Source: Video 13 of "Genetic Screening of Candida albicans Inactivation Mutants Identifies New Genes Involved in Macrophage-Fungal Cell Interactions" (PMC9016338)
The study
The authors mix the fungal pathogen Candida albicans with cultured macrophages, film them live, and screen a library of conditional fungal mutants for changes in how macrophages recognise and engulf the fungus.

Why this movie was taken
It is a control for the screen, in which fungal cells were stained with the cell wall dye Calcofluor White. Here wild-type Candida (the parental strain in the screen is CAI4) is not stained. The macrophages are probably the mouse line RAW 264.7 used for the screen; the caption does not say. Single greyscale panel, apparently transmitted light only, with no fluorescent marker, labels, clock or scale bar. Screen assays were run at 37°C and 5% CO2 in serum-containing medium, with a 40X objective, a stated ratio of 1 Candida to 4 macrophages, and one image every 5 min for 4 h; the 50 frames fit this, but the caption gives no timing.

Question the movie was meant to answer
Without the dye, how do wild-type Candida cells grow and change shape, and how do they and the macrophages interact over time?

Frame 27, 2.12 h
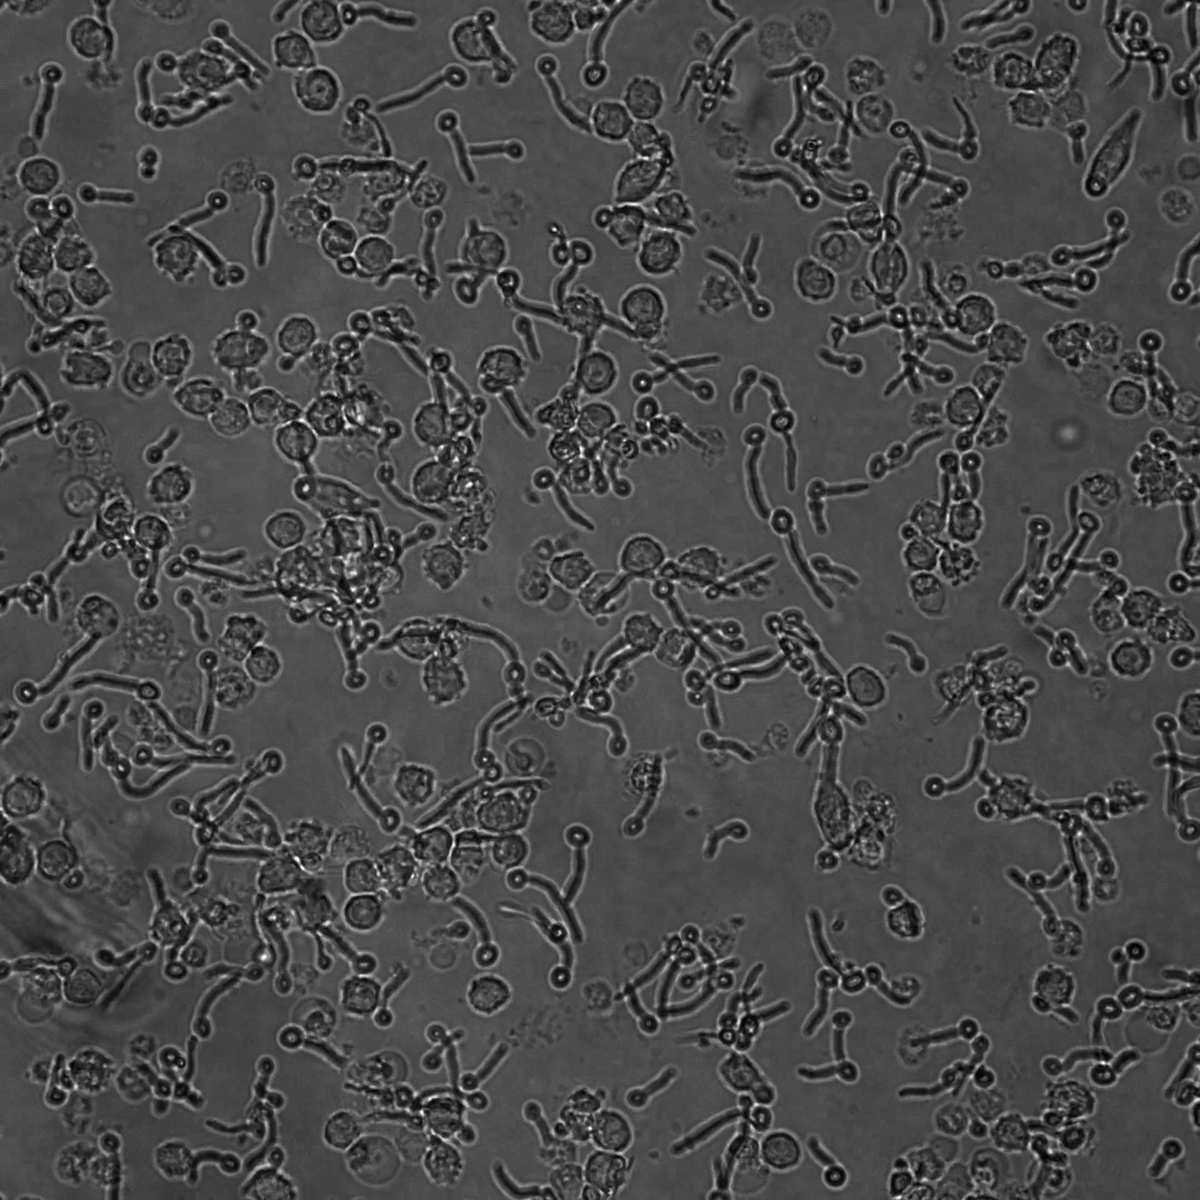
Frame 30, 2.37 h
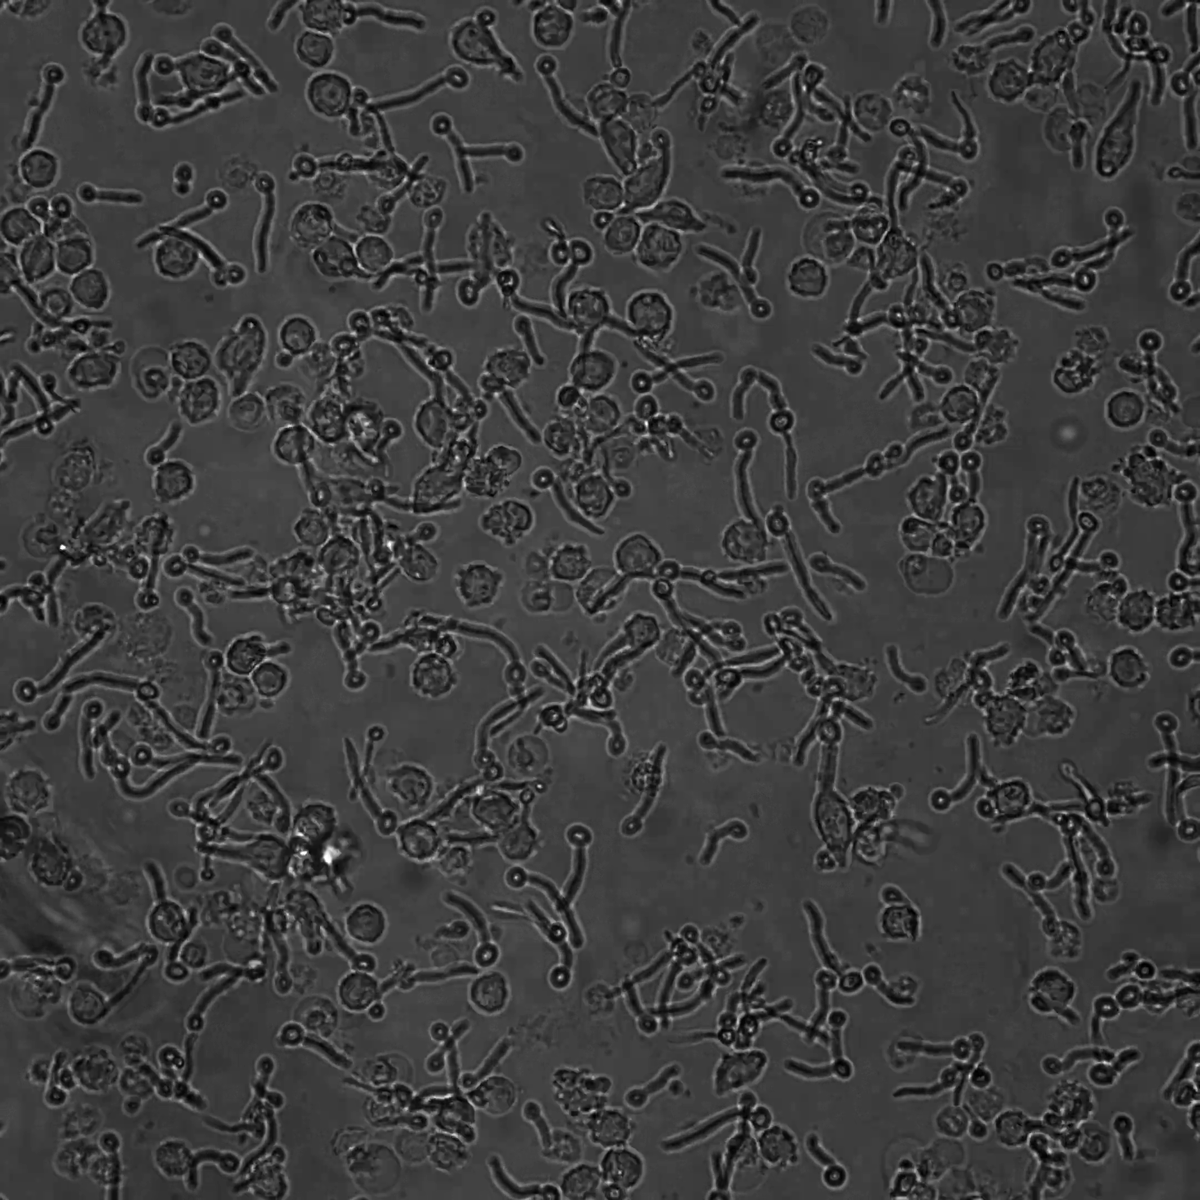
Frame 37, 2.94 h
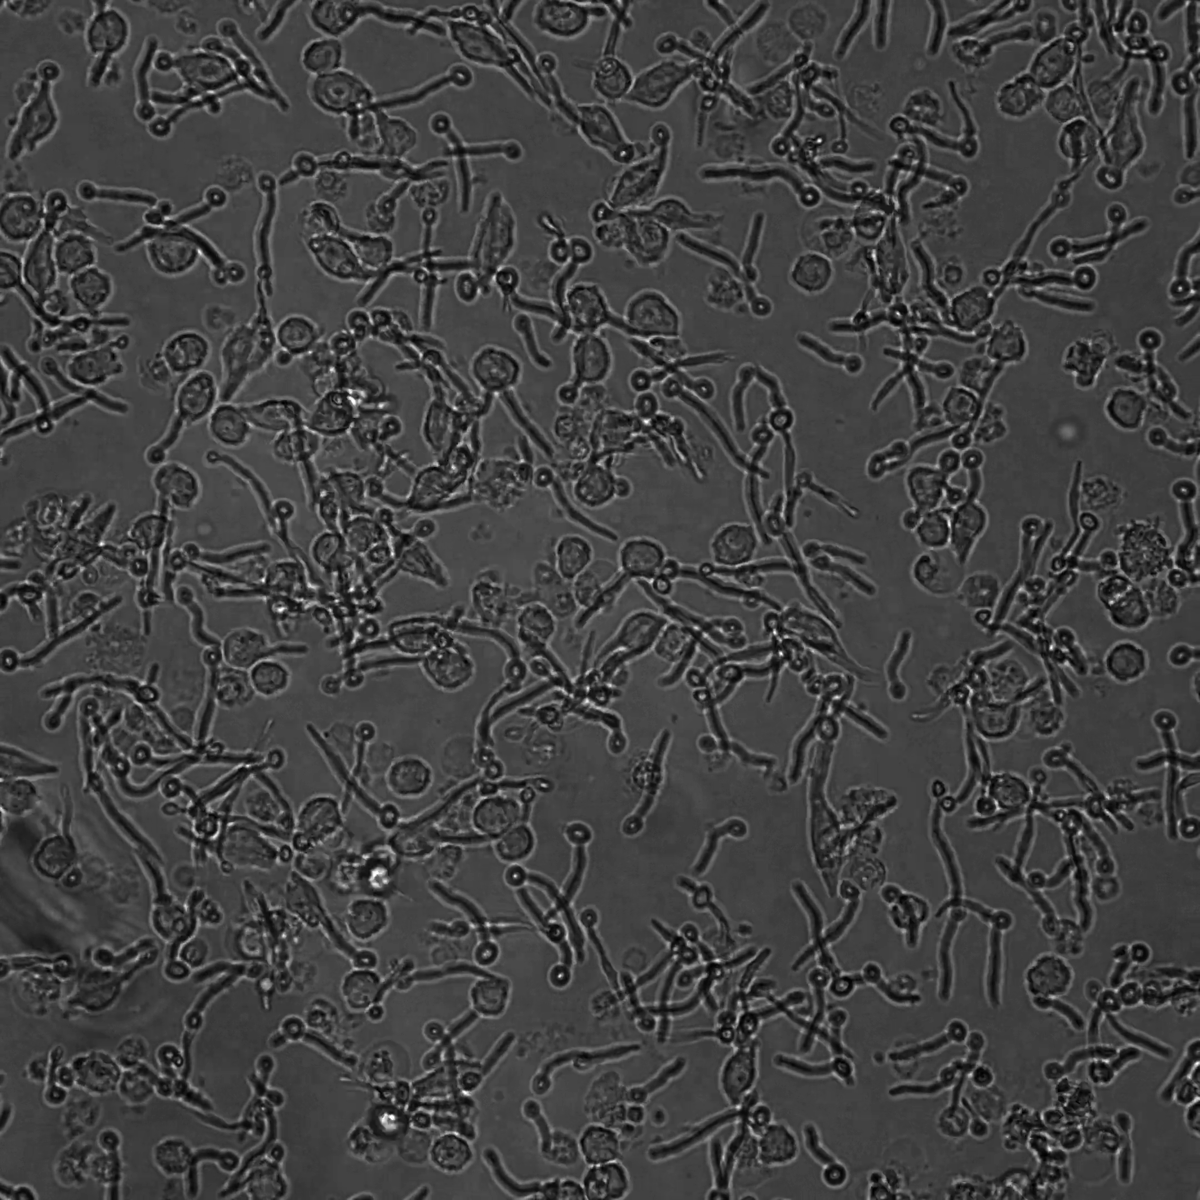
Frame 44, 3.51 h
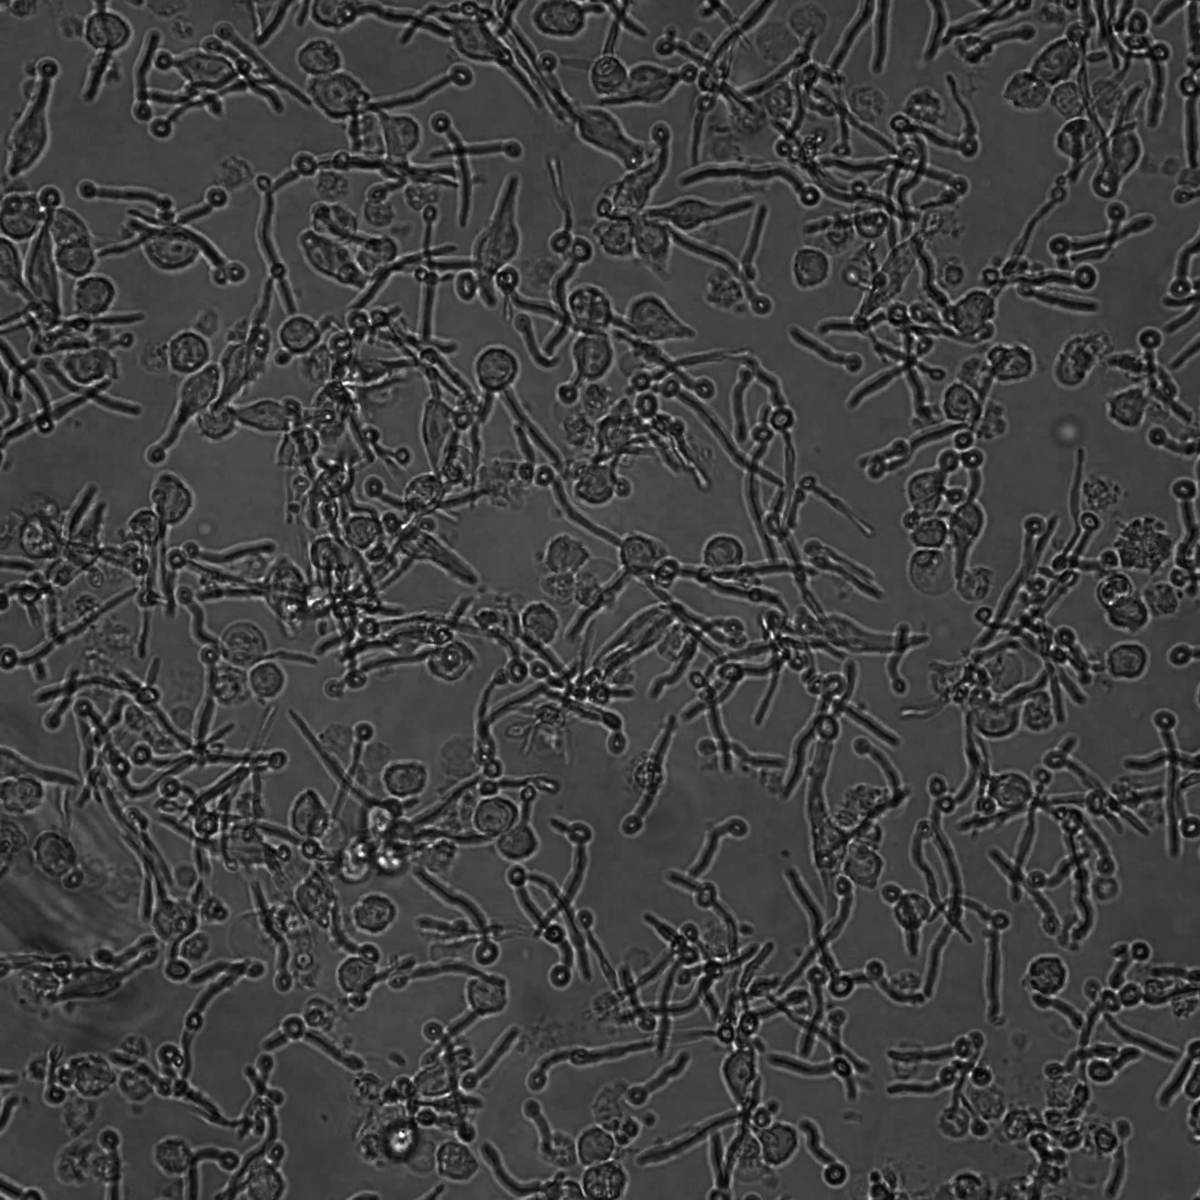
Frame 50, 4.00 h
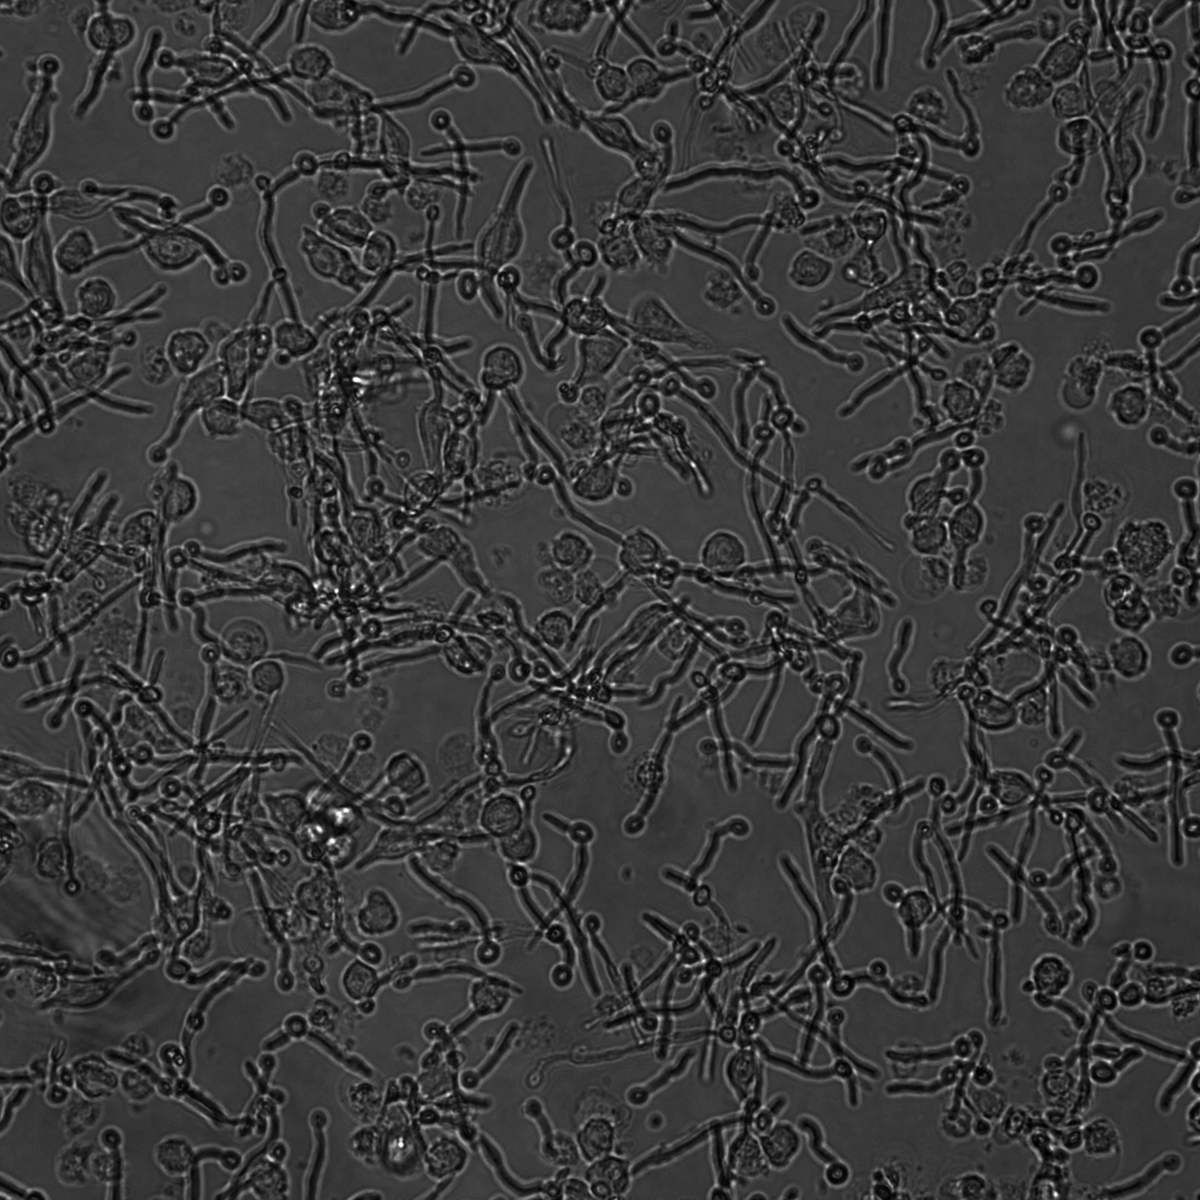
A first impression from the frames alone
A filament seems to emerge from a still-round macrophage and keep extending, and the host pales only later. Seen: at about 2.29-2.37 h the upper macrophage is dark and compact, with a short projection on one side. The projection is longer at 2.61-2.69 h, clear at 2.86 h, and about as long as the macrophage is wide by 3.5-3.8 h. No free mother yeast is obvious at its outer end. From about 3.4 h the host looks larger, paler and concentrically ringed, while the macrophage beside it stays sharp. Established: ingested Candida can form hyphae inside macrophages, and both hyphal outgrowth and pyroptosis can kill the host. Inference: this is the best candidate here for outgrowth from inside a host cell. If so, the host kept its outline for roughly an hour after the tip appeared outside, so exit and collapse are separate steps. The notes report no healthy macrophage pierced and do not describe this cell. A mother yeast lying above or below the macrophage could look the same.

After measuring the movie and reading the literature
Fungal thread leaves macrophage before cell fades
In one macrophage followed frame by frame, a yeast taken up early grew a thread that stuck out about half an hour before the cell turned pale, but two similar cells in other movies did not pale while watched, so this is one example of a known kind of escape whose cause of death is untested.

The limits first. Nothing in this movie can show whether a phagosome was sealed, a membrane was pierced or a macrophage lysed, because it is one transmitted-light plane with no marker. And the sequence "tip out, then host pales" was seen in 1 of 3 cells tracked; the other two, in Videos 7 and 12, did not become ghosts in the frames viewed.

In that one cell the filament is real and has a history the first reader missed. A yeast touches the macrophage at 0.49 h and is on or in it by 0.57-0.65 h. A dark filament then lies across the cell, and from about 1.2 to 1.9 h a bulb at one end sticks out on the lower left. The macrophage shifts, the bulb is hidden, and at 2.29 h a tip appears on the opposite side. The rear of the filament later runs into the host outline. One yeast, taken up early, is the simplest reading, but debris hides one frame, the bulb looks detached in another, and partial engulfment is as likely as a sealed phagosome.

The tip appeared in one jump of about 21 px, then advanced at 2.7 and later 1.1 px per frame, against roughly 2-4 for free hyphae. The first exposure was mostly movement.

The order given by the reader holds, but the timing does not. The host loses its dark contrast at 2.8-2.9 h while the touching neighbour is unchanged, a lag of 0.5-0.65 h rather than an hour.

A free hypha also reaches this macrophage at 2.86 h, within the paling interval. A second macrophage looked ragged soon after such contact, though the darkness measure did not show paling there. Three others in contact with free hyphae did not become ghosts, so 2 of 5 contacts inspected were followed by collapse. Pale macrophages are present early as well. The cause of this cell's paling is open.

The paper states that Candida broke through in close to 10% of engulfments and discusses lysis. Its Figures 1 and 3-6 and Supplementary Figures 1-2 show fields and uptake rates and follow no single host. Bain et al. 2012 had already filmed internal growth, tip-first exit, partial engulfment with host survival, and rupture. Maxson et al. describe open phagosomes; Ding et al. score escape and propidium iodide entry separately. What remains new is a single-cell delay, from a well-tracked example of a known process. A membrane marker, outside-only stain and propidium iodide in z-stacks would test it.

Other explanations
1. Open, partial engulfment instead of outgrowth from a sealed phagosome (compatible with the account above): about 0.5. For: bulb outside at f16-24; Video 12 shows this plainly with red label. Against: bulb covered from f25.

2. Filament over or under the macrophage: about 0.15. For: transmitted light only. Against: it lies within the outline as the host moves, and its rear enters the outline.

3. Collapse triggered or helped by the free hypha arriving from the upper left: about 0.15, lowered after a check. For: contact at f36 falls in the paling interval; a second macrophage (x about 100, y about 620) turned ragged at f27-30 after a hypha touched it at f26. Against: darkness starts to fall at f35, before visible contact (order good to about one frame); three other macrophages in contact with free hyphae, near (490, 810), (205, 395) and (95, 370), show no ghosting through f50, though they spread or change shape. So 2 of 5 inspected contacts were followed by collapse, in a sample chosen by eye.

4. Unrelated host death: about 0.25. For: pale macrophages are present from early frames, including the lower-left neighbour. 

5. Focus or illumination artefact: under 0.03; the touching cell is unchanged.

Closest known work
Nearest: PMC3430864 (Bain 2012, opened in full), J774 macrophages filmed every minute: internal hyphal growth ending in rupture in most cases, tip-first non-lytic expulsion in under 1%, and partial engulfment with an exposed tip while the host stays viable. Same: internal growth, tip outside, host outline kept. Left as new: only the delay in one cell (tip visible about 0.5-0.65 h before paling) and the bulb protruding first on the other side. 

PMC8602704 (Ding 2021, passages read): escaped hyphae and propidium iodide uptake scored separately in BMDMs; no per-cell delay in the passages read. 

PMC5897098 (Maxson 2018, passages read): open tubular phagosomes with actin cuffs in RAW-Dectin1 cells, which would explain an intact host with hypha outside. 

PMC4363425 (Rab14, passages read): hypha-mediated lysis, detectable by 4 h. 

Abstracts only: PMC8053999 (hyphal folding), PMC6134096 (phagosome damage by hyphae).

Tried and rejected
The bright cluster near x 330, y 870 was not the described cell. Host radius from the halo jumps between rings once the cell is a ghost, so it was not used. A line profile along the external hypha was off-axis in some frames. The same darkness measure did not detect paling in the second macrophage (10th percentile fell from 0.55 to 0.42, f26-30), so its collapse rests on appearance alone. Slowing of the filament after paling was not taken as biology, because the filament pivots and tilts. Free hyphae causing collapse was checked on three further contacts and weakened.

